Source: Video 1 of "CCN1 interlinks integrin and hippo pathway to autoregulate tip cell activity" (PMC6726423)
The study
The authors test what CCN1 does to endothelial cell behaviour in blood vessel growth, using zebrafish embryos, mice, mouse aortic rings and cultured human endothelial cells.

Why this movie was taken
It belongs to the wound migration assay. A confluent layer of human endothelial cells (HUVEC in the figure legend, the EA.hy926 line in the methods) was starved in low serum, treated with mitomycin C, scratched with a pipette tip, washed, and given CCN1 (10 ng/mL), VEGF (10 ng/mL) or vehicle. Two movies share one caption, and the paper does not say which treatment this one shows; it may be the control or the CCN1 well. Single panel, greyscale transmitted light, no fluorescent marker. The lighter central band appears to be a software overlay marking the starting wound; the paper does not explain it. The printed clock runs from day 0, 0:00 to day 1, 0:00, with about 26 distinct frames (roughly one per hour, inferred). Scale bar 300 µm.

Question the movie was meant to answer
Do endothelial cells move into the wound under this condition, and if so how far, how fast and in what manner?

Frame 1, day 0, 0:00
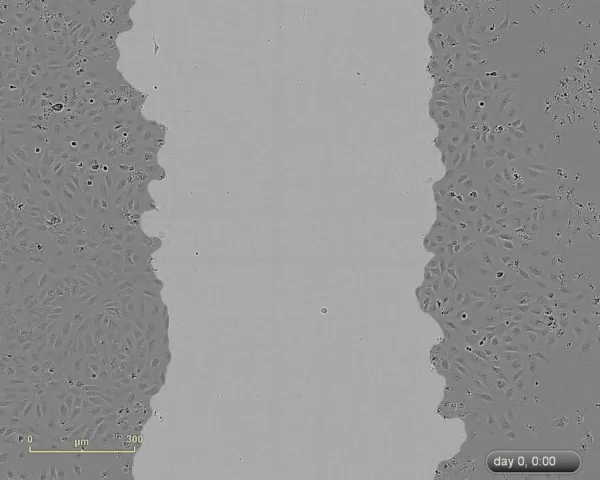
Endothelial cells line blood vessels as a thin sheet, held together by VE-cadherin junctions and anchored to matrix through integrins. In other endothelial wounds, losing neighbours on one side frees the edge cells to polarise: Rac-driven actin pushes out lamellipodia, new integrin adhesions give grip, actomyosin pulls the rear forward, and junctions transmit the pull to followers. CCN1 is known to bind integrins such as αvβ3, so it could strengthen this programme, but the treatment here is unknown. Low serum and mitomycin C restrain proliferation, so closure should mostly report migration and spreading.

At time zero the cells have just lost their neighbours and show no clear migratory response. The margins are scalloped, as expected from mechanical tearing, without obvious broad lamellipodia, and the gap is roughly 700–900 µm wide, essentially empty except for one spindle-shaped cell left near one margin and a few particles. Behind one edge, polygonal to elongated cells form a fairly continuous sheet with no common orientation toward the wound. The opposite sheet is less intact: its cells thin out into a sparse, debris-strewn area a few hundred micrometres back, so they may have free space on both sides. Scattered rounded, refractile cells and granular clumps are probably dying or damaged cells.

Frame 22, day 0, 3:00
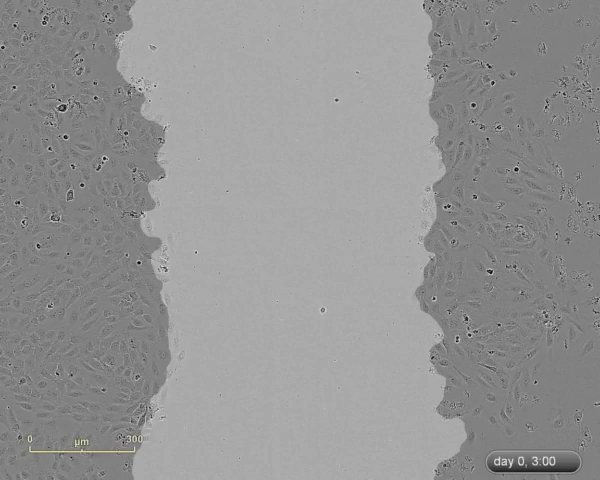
The edge cells are switching from a torn margin to an active, protrusive front. Within the first hour only faint extensions cross parts of the original wound line. By three hours flattened lamellae and some cell bodies lie beyond it on both sides, most clearly in the concave bays and locally about 30-50 µm out. Freed edges are probably building Rac-driven protrusions and new integrin adhesions. Advance is patchy, and elsewhere the cells have barely crossed, so most of the gap remains open. Granular debris now lies beyond the line in places, perhaps carried on advancing cells.

Behind the front, many cells look broader and flatter, suggesting that spreading contributes alongside migration, though sharper focus may exaggerate this. In the less intact sheet, many cells are elongated, some directed toward the sparse area behind, consistent with free space on both sides. The isolated spindle cell in the gap has withdrawn its processes and become compact, so it is not helping closure. Early protrusion alone does not reveal the treatment.

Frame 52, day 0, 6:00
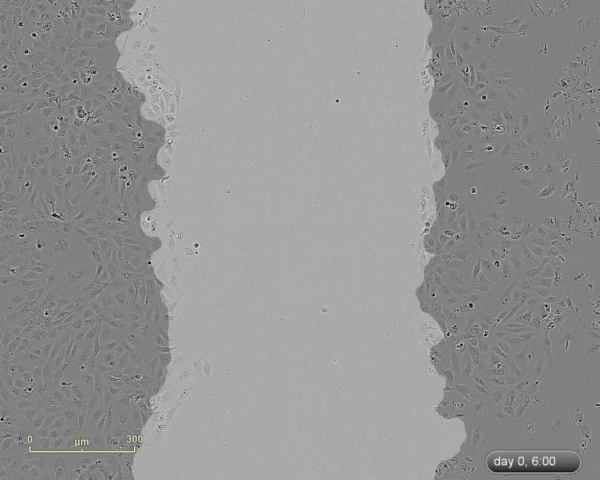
The denser sheet has moved from protrusion to migration, with whole cell bodies and their nuclei now past the original wound line. Most bays along this edge hold several cells, and the foremost lie about 100-150 µm out in the upper bay and near the lower margin. Locally the front gained roughly 20-30 µm/h, so spreading alone no longer explains the advance. Underneath, Rac-driven lamellipodia and integrin adhesions are probably pulling edge cells forward while junctions drag their neighbours. The leaders form loose groups with gaps between them, so cell-cell coupling looks partial. In the upper bay they have reached the once isolated cell, which has stayed in place and is now one of several cells there.

The thinner sheet gained little, staying within about 40-50 µm of its line, and its large lower bay is still empty. Fewer cells to fill the space and room behind the edge could both weaken a directed advance, so this asymmetry probably reflects sheet condition, since both edges share the same medium. Behind the leading front, many cells lie parallel or oblique to the wound, so polarity toward it has not clearly spread rearward.

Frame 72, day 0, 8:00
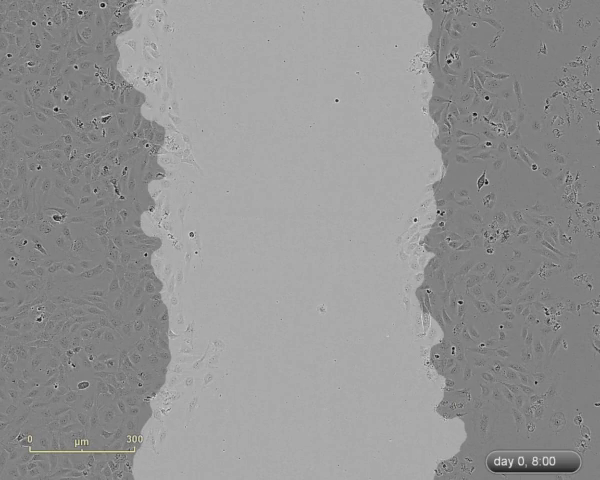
The thinner sheet has now joined the migration, but only locally. Near its middle, a group of cells that had barely crossed at 6:00 pushes about 90-100 µm beyond the wound line. Most of that gain came in the first hour; during the second the foremost cells advanced little while others filled in around them. Cell bodies, not just lamellae, now also lie ahead of the projecting stretch next to it. A fairly well-populated region backs this group, whereas the lower bay, with few cells behind it, is still empty. My earlier explanation that the whole sheet's condition holds it back was therefore too broad: local cell supply probably matters more.

The denser sheet keeps moving, its leaders gaining roughly 20 µm/h and reaching about 150 µm out. Several leaders are elongated, with thin processes reaching into the open space, probably tipped by new integrin adhesions. Followers increasingly fill the strip behind them, suggesting loosely coupled collective migration. Most of the gap remains open.

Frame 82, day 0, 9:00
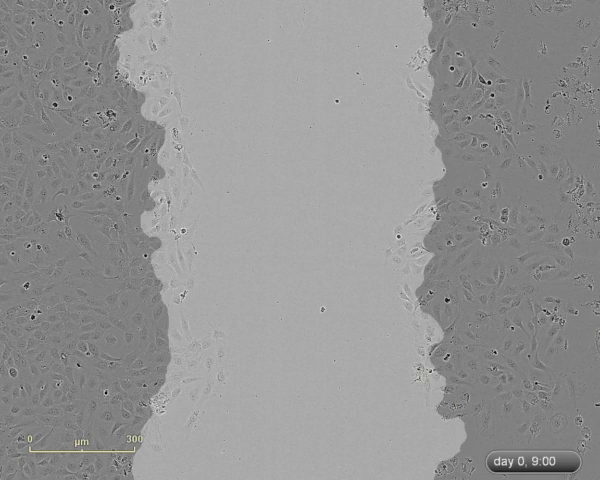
The thinner sheet has resumed its advance, and the two margins have swapped pace. Its middle group, nearly stalled during the previous hour, pushes roughly 30-40 µm further, with its foremost cells now about 120-130 µm past the wound line. Elongated cells at its upper flank angle into the gap, and higher along the same margin a few spindle-shaped cells have newly crossed, about 50 µm out. The lower bay remains empty, which still fits local cell supply as a limit.

The denser sheet's leaders gain little, perhaps 10-15 µm in the lower group and almost nothing near the middle, while cells behind them remain spread across the strip already taken. Such stop-and-go movement probably reflects leaders alternating between protrusion with new integrin adhesion and waiting for rear release or followers.

The cell that began alone in the upper bay is no longer isolated, because the sheet has spread past it. The only body still alone in mid-gap is a small, round, refractile one that has kept its shape and place since 0:00, so it is probably a detached cell or particle and contributes nothing to closure.

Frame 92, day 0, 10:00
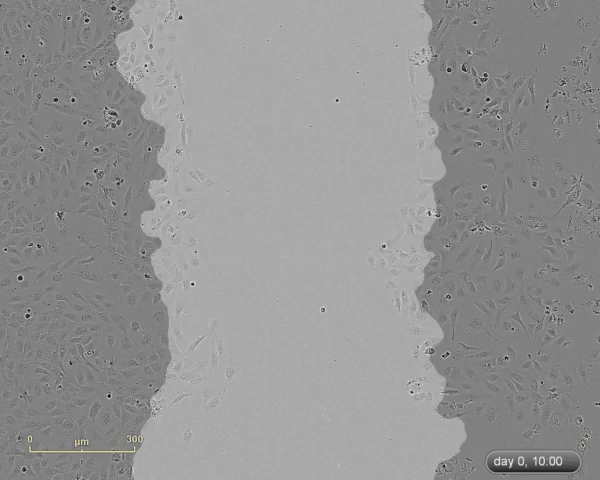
Both margins now advance together, but through small groups of leaders rather than as whole fronts. The thinner sheet's middle group is again the fastest, its foremost cells gaining about 40-50 µm to reach roughly 170 µm past the wound line, with looser followers behind. In the denser sheet, leaders that had nearly stalled move again: the lower group extends 30-40 µm further, to about 200 µm, and a mid-edge cell gains roughly 30 µm. Meanwhile its upper bay barely advances, and its foremost cells lie largely parallel to the edge.

The mid-edge leader, if it is the earlier slender cell, has broadened and now projects obliquely into the gap. It has probably formed a wider Rac-driven lamella with fresh integrin adhesions. Space separates it from its followers, supporting weak coupling.

The thinner sheet's lower bay stays empty, and the round body in mid-gap is still inert. Across the middle, about 480 µm remains open.

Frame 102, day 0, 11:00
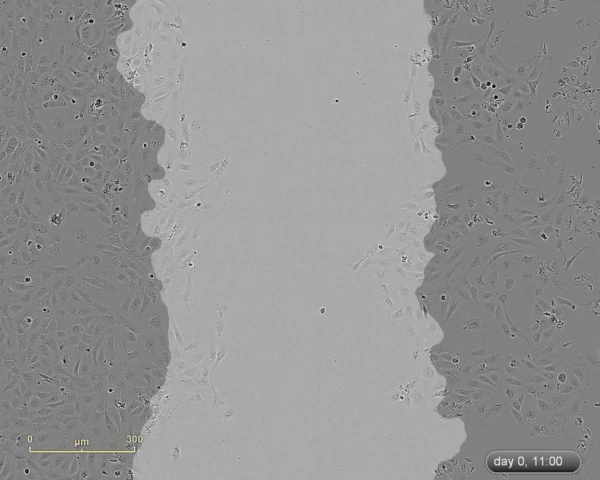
Advance is now concentrated in two pioneer groups, as cells at the front become long and polarised. The denser sheet's mid-edge leader pushes its tip roughly 50 µm further, to nearly 190 µm past the wound line. It is drawn out obliquely into the gap, and one or more slender cells now trail in line behind it. My earlier reading of an isolated, weakly coupled leader may therefore understate its contact with followers; this could be a chain held by remaining junctions or followers guided along its path. The thinner sheet's middle group gains about 40-45 µm, reaching roughly 210 µm, and also narrows to an oblique tip.

Elsewhere, movement brings little closure. Most of the denser sheet's lower group makes no net gain, and several of its cells lie parallel to the edge, although one cell at its lower end moves about 40 µm outward, to roughly 220 µm past the nearby wound line. Below it, what is probably the same solitary cell has shifted along and back toward the margin, suggesting that cells without close neighbours keep direction poorly. The thinner sheet's lower bay remains empty, and about 440 µm is open across the middle.

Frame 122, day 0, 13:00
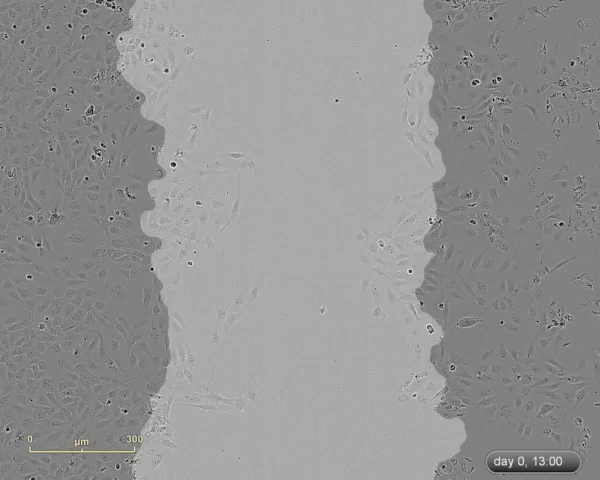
The denser sheet now leads, as several groups migrate in turn while the opposite group widens instead of advancing. Its mid-edge leaders gain about 75-80 µm, mostly in the second hour, reaching roughly 260 µm past the wound line. They first looked compact; now one is spindle-shaped, with long thin processes trailing behind and a slender neighbour lying parallel to the wound. Leaders probably alternate between rear release and renewed Rac-driven extension, with only loose contacts. The lower group also moves: its foremost cell gains about 70 µm and others align toward the gap. Between these groups, a loose set of flat cells has come about as far out.

The thinner sheet's middle group extended slightly, then lost its pointed tip, ending with no forward gain. Cells on its lower flank moved up instead, broadening the front. Its lower bay stays empty. Opposite this group, about 400 µm remains open at its upper part but only about 300 µm at its lower part.

Some divisions probably escape mitomycin C. In the denser sheet, a rounded doublet seen at 12:00 is gone an hour later, with flat cells in its place, and in the thinner sheet a doublet now sits where a flat cell lay at 12:00. Dying cells would more likely stay rounded, as several single bodies here do.

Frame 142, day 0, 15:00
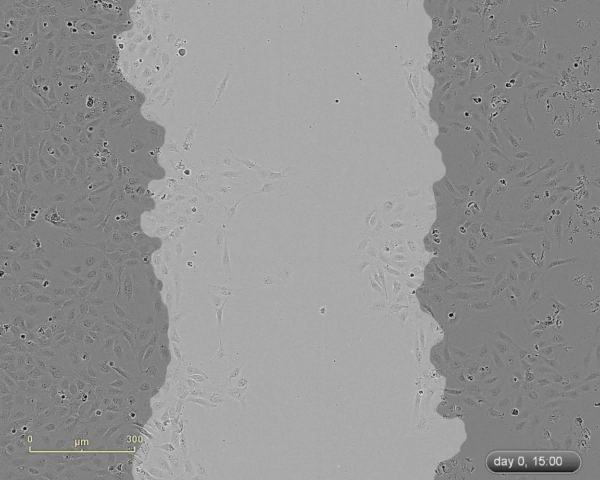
The denser sheet is still extending, but through a sparse vanguard linked by thin processes. Its mid-edge leaders' foremost tips gain roughly 90 µm, faster in the second hour, reaching about 350 µm past the wound line. A flat pair lower down advances similarly, narrowing the gap to about 200 µm opposite the thinner sheet's middle group. Long processes appear to connect some leaders and followers, so brief adhesive contacts probably coexist with independent movement. Rac-driven extension on new integrin adhesions could explain the speed.

Other cells convert motility into little progress. One spindle cell near the upper bay moves outward alone but lies mostly parallel to the wound. The lower group loses its outstretched alignment and slips back slightly, suggesting unstable polarity. The thinner sheet's middle group again makes no forward gain; its upper flank fills instead. Since this stall now spans several hours despite a populated margin, cell supply alone, as I proposed earlier, does not explain it. The lower bay's floor is still bare, but a faint, flattened cell has moved down past the neighbouring lip and now sits at the bay's mouth.

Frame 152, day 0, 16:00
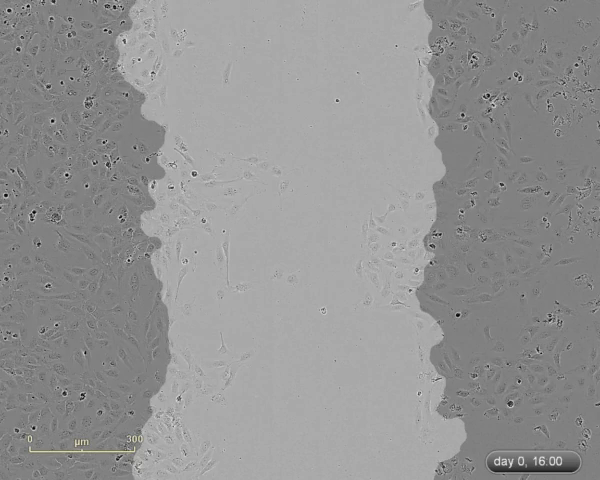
The denser sheet's leaders are now moving their cell bodies forward instead of reaching further. The mid-edge pioneers lose many long processes and become compact. The foremost tip holds near 350 µm past the wound line, while the leading cell body appears to move about 40 µm closer to it. Actomyosin-driven rear release after extension would explain this, and shorter processes leave fewer visible links between cells. The flat pair gains only 15-20 µm and also looks more compact.

Other polarity remains changeable. The solitary spindle cell near the upper bay shortens and slides mainly along the wound, while the lower group regains an oblique extension into the gap.

The thinner sheet loses ground in places: spindle cells along its upper margin fall back roughly 25-40 µm toward the wound line, so crossing it was reversible. They probably released front adhesions or were pulled back by neighbours. Its middle group still does not advance. At the lower bay, the flattened cell at the mouth has shifted further across it, ahead of a floor that is still bare.

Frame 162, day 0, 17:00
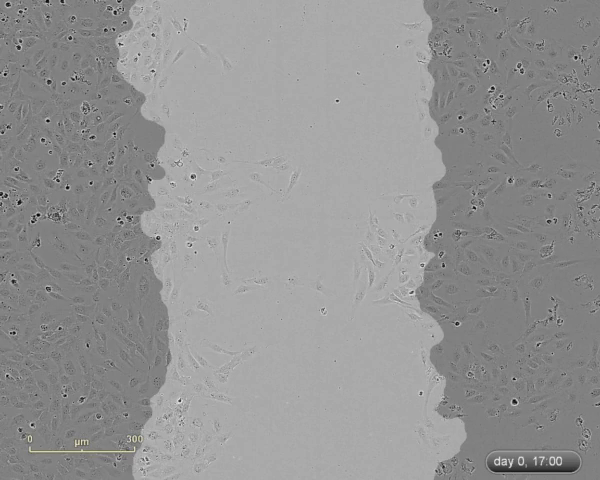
The denser sheet's vanguard converts its compact phase into forward movement. The flat pair separates: its leading cell advances roughly 70-75 µm while its partner gains only about 40 µm, narrowing the gap to the thinner sheet's middle group to roughly 80-100 µm. Elongated followers lie behind along nearly the same path, perhaps guided by deposited matrix or brief contacts. The mid-edge leader gains about 30-40 µm and becomes spindle-shaped, consistent with renewed Rac-driven protrusion after rear release.

Near the upper bay, the solitary spindle cell has turned obliquely, and a slender cell now lies just behind it, so isolation was temporary.

The thinner sheet's middle group elongates, but many cells point along the wound and its front barely advances. Cells are therefore motile but poorly directed, rather than simply too few. Higher up, one cell reaches about 80 µm past the line. The lower bay is now being entered: at least two flattened cells lie at its mouth, one already further in, with a long slender cell trailing along the lip above them.

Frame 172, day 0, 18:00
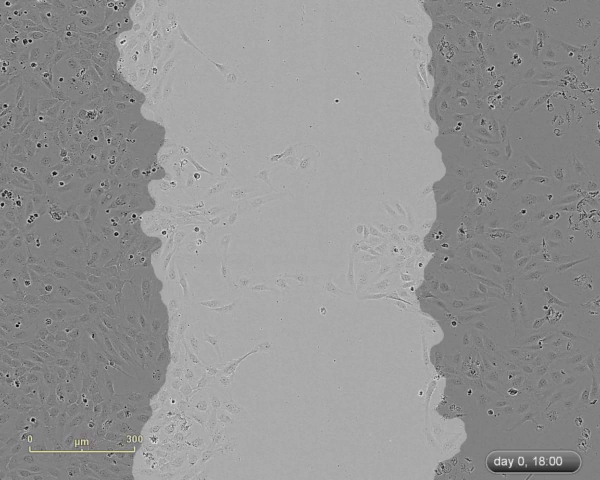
The first bridge across the wound is forming, because the denser sheet's leading cell has reached the opposite middle group. Its body moves only about 35-40 µm, but a thin process extends ahead and appears to touch the other front. A few cells follow in a row behind it. The cells may now be probing each other before building VE-cadherin junctions, though no junction can be resolved. Most of the thinner sheet's group still does not advance, and many of its cells shift from spindles to broader, polygonal shapes, as if settling into a sheet.

The mid-edge leader turns from a spindle into a rounded cell behind a broad, curved lamella, probably Rac-driven, gaining roughly 50 µm at its front. The lower group's tip extends about 45 µm. Near the upper bay, a stretched follower now links to the former loner, making a short chain.

The thinner sheet's uppermost cells again lie along the wound rather than into it. Flattened cells persist in the lower bay, supporting late entry there. Hundreds of micrometres remain open above and below the bridge.

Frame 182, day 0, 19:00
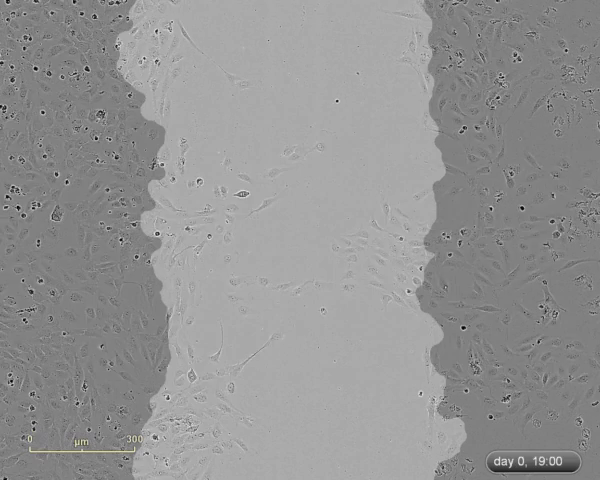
The first bridge is becoming a cellular join. The denser sheet's leading cell has moved its body roughly 45-50 µm forward and now sits compactly beside cells of the opposite front, while a follower sends a thin process toward it. The leader probably let go at its rear after making contact. New VE-cadherin junctions are possible, though none can be resolved.

The thinner sheet's middle group also advances, placing cells about 50 µm ahead of its earlier front, just above the contact, so my suggestion that it was settling into a sheet was premature. Near the top of this margin, cells again extend into the gap.

Elsewhere the denser sheet's vanguard keeps going: the mid-edge leader's body travels about 60 µm obliquely, trailing a thin process, and the lower group's tip gains roughly 40 µm while stretching. Behind them, a close side-by-side pair may be recent daughters and a refractile, contracted cell may be entering mitosis or detaching. Most of the wound above and below the join remains open.

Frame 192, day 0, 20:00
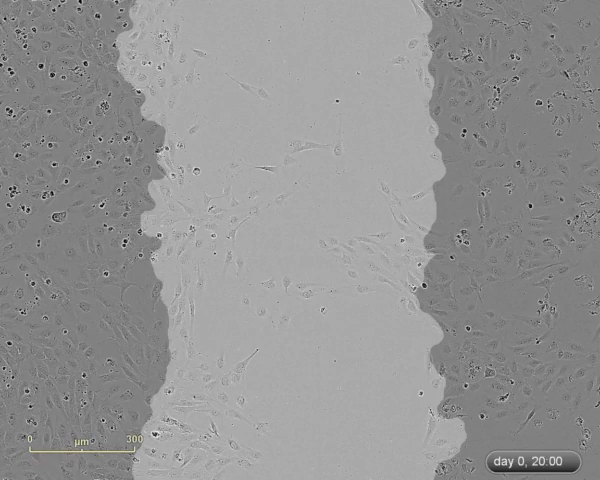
The first join is being drawn into the opposite group rather than breaking on contact. The denser sheet's leading cell moves about 45 µm further among those cells and elongates, while a follower stays nearly in place but stretches a long thin process toward it. Lasting adhesion seems likely, though junctions remain unresolved. The thinner sheet's middle group also streams outward above the join, gaining roughly 30-35 µm.

Elsewhere contact and direction stay unstable. The mid-edge leader advances about 50 µm, then lies upright along the wound as the cell behind reaches to its side. Near the upper bay, the chain's front moves about 60 µm but its stretched link to the rear spindle is gone, so that tie was transient. The lower group's long tip is replaced by a shorter one about 70 µm back; either it retracted, or the tip cell detached and became the flat cell now ahead.

The side-by-side pair may have separated into two spread, branched cells, consistent with post-division spreading. Wide gaps persist above and below.

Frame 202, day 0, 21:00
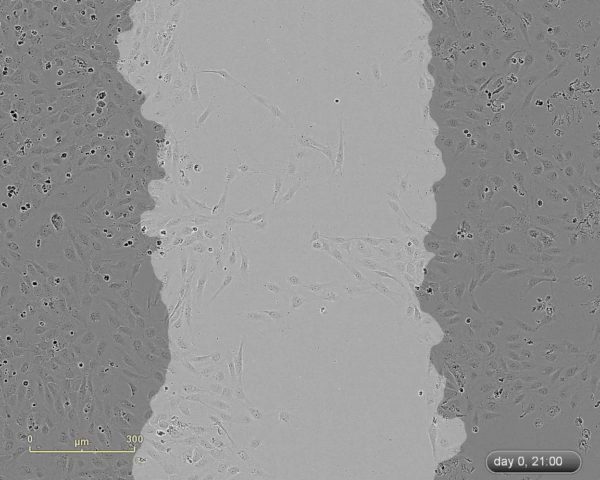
The first join is consolidating, from a stretched leader-follower link into a row of cell bodies joining the two fronts. Followers have spread along the former long process and fill much of the remaining space, so adhesion has probably persisted, although VE-cadherin junctions cannot be resolved. Just above, the thinner sheet's middle group gains only about 20 µm, but its elongated cells converge on a compact tip cell, as if following a shared path.

The denser sheet's vanguard is building links more than advancing. The mid-edge leader elongates along the wound while its follower now meets its side. Near the upper bay, a long thin process again connects front and rear cells, so the tie I called transient can re-form. The front cell also reaches toward the mid-edge pair.

Polarity stays uneven: the lower group's tip cell turns upright and loses roughly 50 µm of reach, while a flat cell near the lower margin advances about 60 µm. One spindle cell high on the thinner sheet's margin now lies about 150 µm out. Large gaps remain above and below the join.

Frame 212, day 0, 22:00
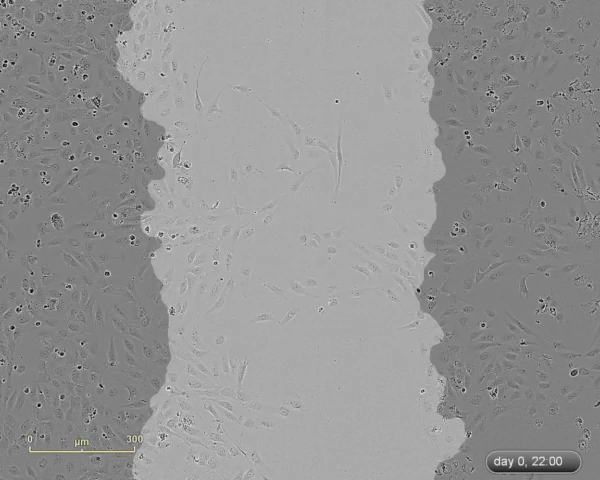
The denser sheet's scattered pioneers are linking into a multicellular strand. Near the upper bay, cells close the space to the mid-edge pair, so an almost continuous oblique line now runs to the leader. Long processes and repeated contacts probably helped recruit them, though migration along a shared track would look similar. The leader stretches along the wound from roughly 155 to 240 µm without advancing; its adhesions probably pull in opposite directions, with polarity along the wound.

The first join persists as a loose row, with an elongated cell on its far side, while the flat pair below gains roughly 30-50 µm. Just above, the thinner sheet's tip reaches about 35 µm further, but its converging spindles give way to shorter, more separate cells, so the shared path was temporary.

High on that margin, the outlying spindle cell has slid along the wound and back about 30 µm. In the lower bay, a slender spindle cell seen an hour earlier is gone, with a refractile clump near its place, but flat cells still occupy the bay, so entry there has lasted for several hours. Large gaps remain.

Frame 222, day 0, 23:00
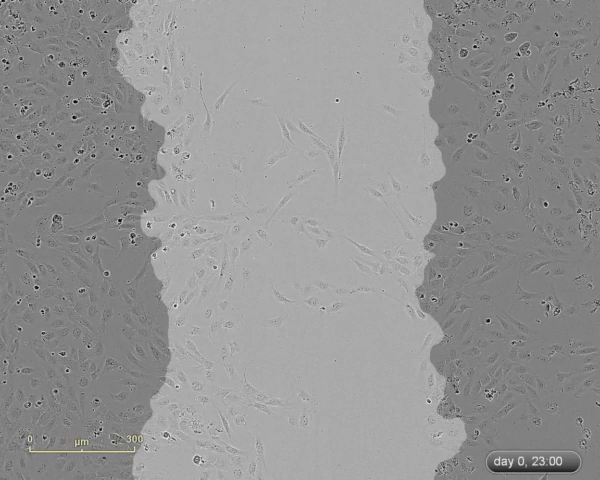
The cells now strengthen contacts unevenly, and a second join is close. The thinner sheet's middle group moves its tip about 35-40 µm obliquely toward the denser sheet, where a spindle cell stretches back at it; roughly 50 µm separates them. The first join tightens into a nearly continuous arc of elongated cells reaching the opposite margin, consistent with lasting adhesion, though junctions remain unresolved.

The pioneer strand contracts instead of extending. Its forward cells gather as several spindles converging on the leader, which shortens to about 170 µm without clear advance, while a gap reopens toward the upper bay. Actomyosin pulling on neighbours or rear release could explain this, so the strand was not a stable cord.

Higher on the thinner sheet's margin, spindle cells draw out long oblique processes and gain perhaps 20-30 µm. The lower group's foremost cells move about 30-40 µm. Behind the denser edge, the contracted, refractile cell seems to have lost its process and rounded up, fitting detachment or mitosis. Large gaps remain.

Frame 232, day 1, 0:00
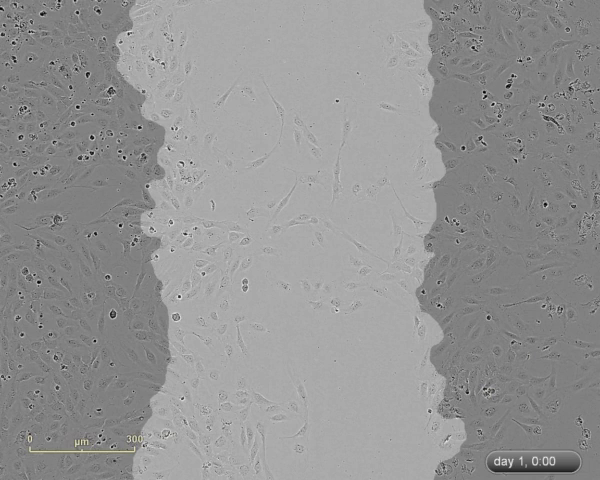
The second join has now formed: the denser sheet's cells and the thinner sheet's middle group meet in an almost continuous oblique line, closing the roughly 50 µm between them. Reciprocal extension probably allowed contact, though VE-cadherin junctions cannot be resolved. The first join loosens as its elongated arc gives way to shorter, more separate cells, so I overread its tightening as consolidation.

The pioneer strand reorganises again. Its converging spindles separate, and two cells align end to end along the wound, spanning roughly 280 µm. Compact cells from the thinner sheet now lie only about 50-60 µm away, suggesting another contact is near. The lower group's front also stretches along the wound with little gain. A rounded, refractile pair appears behind the front, possibly a division escaping mitomycin C, or dying cells.

By 24 hours, migration is clear but closure partial: pioneers bridge the middle through changeable contacts, with hundreds of micrometres open elsewhere. Without a comparison well, this cannot be attributed to CCN1.

